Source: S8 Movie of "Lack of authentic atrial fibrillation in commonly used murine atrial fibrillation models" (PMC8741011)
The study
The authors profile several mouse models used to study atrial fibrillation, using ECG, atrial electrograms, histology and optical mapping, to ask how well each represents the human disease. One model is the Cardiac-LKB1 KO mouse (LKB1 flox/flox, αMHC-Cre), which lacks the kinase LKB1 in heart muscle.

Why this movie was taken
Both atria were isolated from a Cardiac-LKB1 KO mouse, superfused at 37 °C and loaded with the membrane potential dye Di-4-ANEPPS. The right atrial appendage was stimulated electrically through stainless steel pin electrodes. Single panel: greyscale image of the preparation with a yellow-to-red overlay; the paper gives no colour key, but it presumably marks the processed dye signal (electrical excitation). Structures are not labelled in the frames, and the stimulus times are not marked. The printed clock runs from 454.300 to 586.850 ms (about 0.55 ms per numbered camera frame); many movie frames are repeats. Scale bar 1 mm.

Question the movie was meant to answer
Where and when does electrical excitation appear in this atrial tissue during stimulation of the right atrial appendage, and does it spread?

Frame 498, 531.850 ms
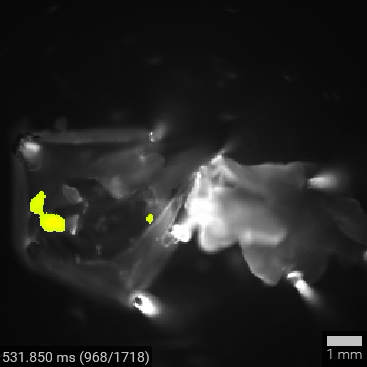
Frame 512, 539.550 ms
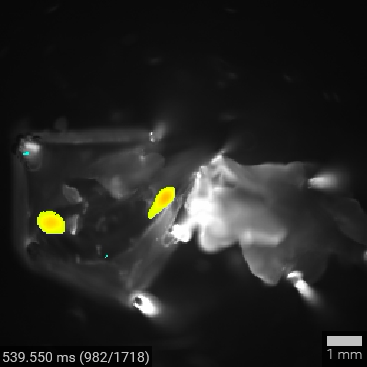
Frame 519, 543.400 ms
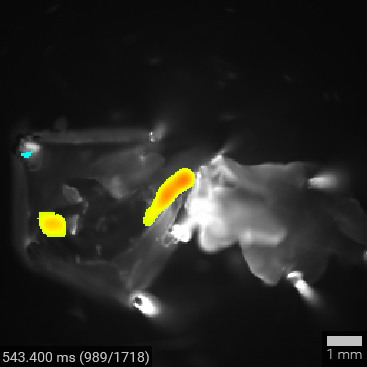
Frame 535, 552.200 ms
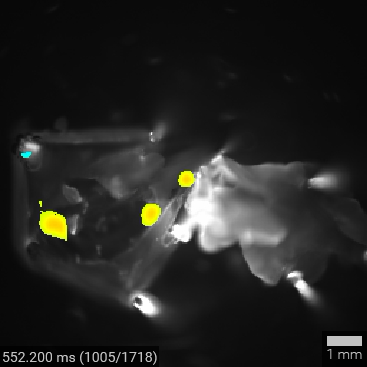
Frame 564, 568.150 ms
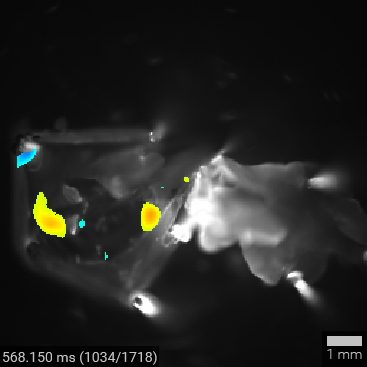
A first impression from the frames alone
Excitation runs toward the probable SAN area, slows and ends there, instead of leaving it. Seen: the band lights first in its middle (537.9-539.55 ms), extends to the bright lobe's border by 543.4 ms, is strongest at that end at 545.05 ms, and the middle drops out by about 547 ms. Established knowledge: a SAN-driven beat normally leaves the node. Inference: either the lead pacemaker lies lower in the band (a subsidiary or shifted site), or the band carries a wave from tissue too dim to see and fails to exit through nodal tissue. S7, per the notes, fires at the upper end, so pacing may have moved the first site.

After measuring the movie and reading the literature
Node beat starts mid-band and runs upward
In one LKB1-lacking mouse atrial preparation, each of three beats lit the middle of a narrow band first and its upper end about 3.5 ms later, but the paper's own map puts the pacemaker near the middle, so the beat is probably leaving the pacemaker, not running into it.

What goes against the finding comes first. The excitation does not slow at the upper end. The last part of its path is faster than the middle, and most of the slow middle is what smoothing does to a constant-speed wave crossing two bright spots. It ends where the display ends, at a bright lobe that shows no overlay in S7 or S8. Whether that tissue is silent or unreadable cannot be told.

The direction is real. In 3 of 3 S8 beats the middle of the band precedes the upper end, with a lag of 3.4-3.7 ms by half-rise. This is one preparation.

The reading depends on the upper end being the node, and Fig 5D says otherwise. The SAN arrow and the earliest colour are just below the upper patch, which follows at about 3-5 ms. The beat therefore most likely spreads from the labelled SAN area, the ordinary direction. Neither histology nor microelectrodes exist for this preparation, so nodal identity is inferred.

Did pacing move the origin? In S7, 3 of 3 beats show faint mid-band specks centred 4.7-5.2 ms before the upper peak. But specks and upper end appear in the same sampled frame, the displayed half-rise map of S7 has its origin in the upper patch, and the S8 source lies some 0.3-0.4 mm below the Fig 5D origin by my reading. A small shift is therefore unlikely but not excluded.

The band does not carry a paced wave. It repeats at 128.7-129.25 ms at 7 of 7 sites, while the pacing-side patch repeats at 124.85-125.4 ms at 7 of 7 sites with signal, and their lag drifts from 41.7 to 34.0 ms. The second rhythm is close to 8 Hz and is probably the stimulus, whose times are not marked. The legend says the same in words: pacing is not propagated and SAN excitation is independent. With two intervals per site, this is a consistent measurement, not a long record.

One wave or two linked domains? Two stationary sources explain 96-97% of displayed variance, yet fail in the upper patch, where the signal moves. A constant-speed wave fails in the lower patch, which fires nearly at once. Raw traces would be needed.

The cause of failed spread is untested. The source shows SCN5A near zero and low CX40 in these atria, and sodium-channel block in human SAN produces exit block and atrial arrest, so failed exit is expected.

In short: a repeatable order, already plotted in Fig 5D without comment and read backwards because the SAN was placed at the wrong end. New here are only the lag and the two cycle lengths.

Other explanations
1. Pacing shifted the lead site. About 12%. For: mid-band is clear in S8 and barely above threshold in S7; the S8 origin is lower than in Fig 5D. Against: same peak order in S7; band not locked to the 125 ms rhythm. 
2. A wave from dim paced tissue failing in the node. About 3%. Against: different cycle lengths at 7 of 7 sites each and drifting lag. 
3. Two linked domains firing in sequence rather than one continuous wave. About 12%. For: rank-2 fit explains 96-97%; first segment is nearly synchronous (-0.25 to 0.35 ms/mm). Against: two stationary sources simulate 0.1-0.2 ms/mm in the upper segment, observed 2.5-3.0, so there is movement inside the upper patch; a constant-speed wave simulates 3.5-4.6 there and 3.5-4.4 in the first segment. Neither simple model fits all three segments. 
4. Threshold hiding an earlier foot at the upper end. About 3%. Half-rise and peak both lag, but raw traces were not available.

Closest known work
Nearest: PMC8741011 (source, opened). Fig 5D plots the same order without comment; left as new is only the S8 lag and the two cycle lengths, which put numbers on 'independent SAN excitations'. 
PMC7770336 (opened, passages): lead site shifts between superior and inferior SAN in rat and human; drug-driven, atria conduct. 
PMC6981137 (opened, passages): human SAN, sodium-channel block slows intranodal conduction; exit block 5/7 and atrial arrest 3/7 at TTX 1-3 uM. Same: silent atrium with low sodium current; differs in species and acute drug. 
PMC6698704 (opened, passages): mouse sinoatrial mapping, 26.9 cm/s, optogenetic pacing moves the lead site; normal atria that capture. 
PMC3836769 (opened, passages): atrial NCX1 KO, no atrial depolarization, SAN itself fails. 
PMC6305593 (search result only): SCN5A E161K, bradycardia, exit block.

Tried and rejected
First kymograph used a wrong axis and colour scale; redone. My 'left' ROI at (50,250) was off the signal (maximum 2 of 255), so its intervals of 117 and 131 ms are void; 7 of 8 new sites had signal and were consistent. Half-rise intervals at the lower spot, 138 and 130 ms, disagree with both rhythms; its late hump gives 124.85 and 123.75 ms, so it follows the patch and not the band. S7 half-rise map has the origin in the upper patch, set aside because of clipping. The slow step as a real conduction delay: mostly reproduced by smoothing. Ripples about 10-12 ms apart in both movies were not explained.

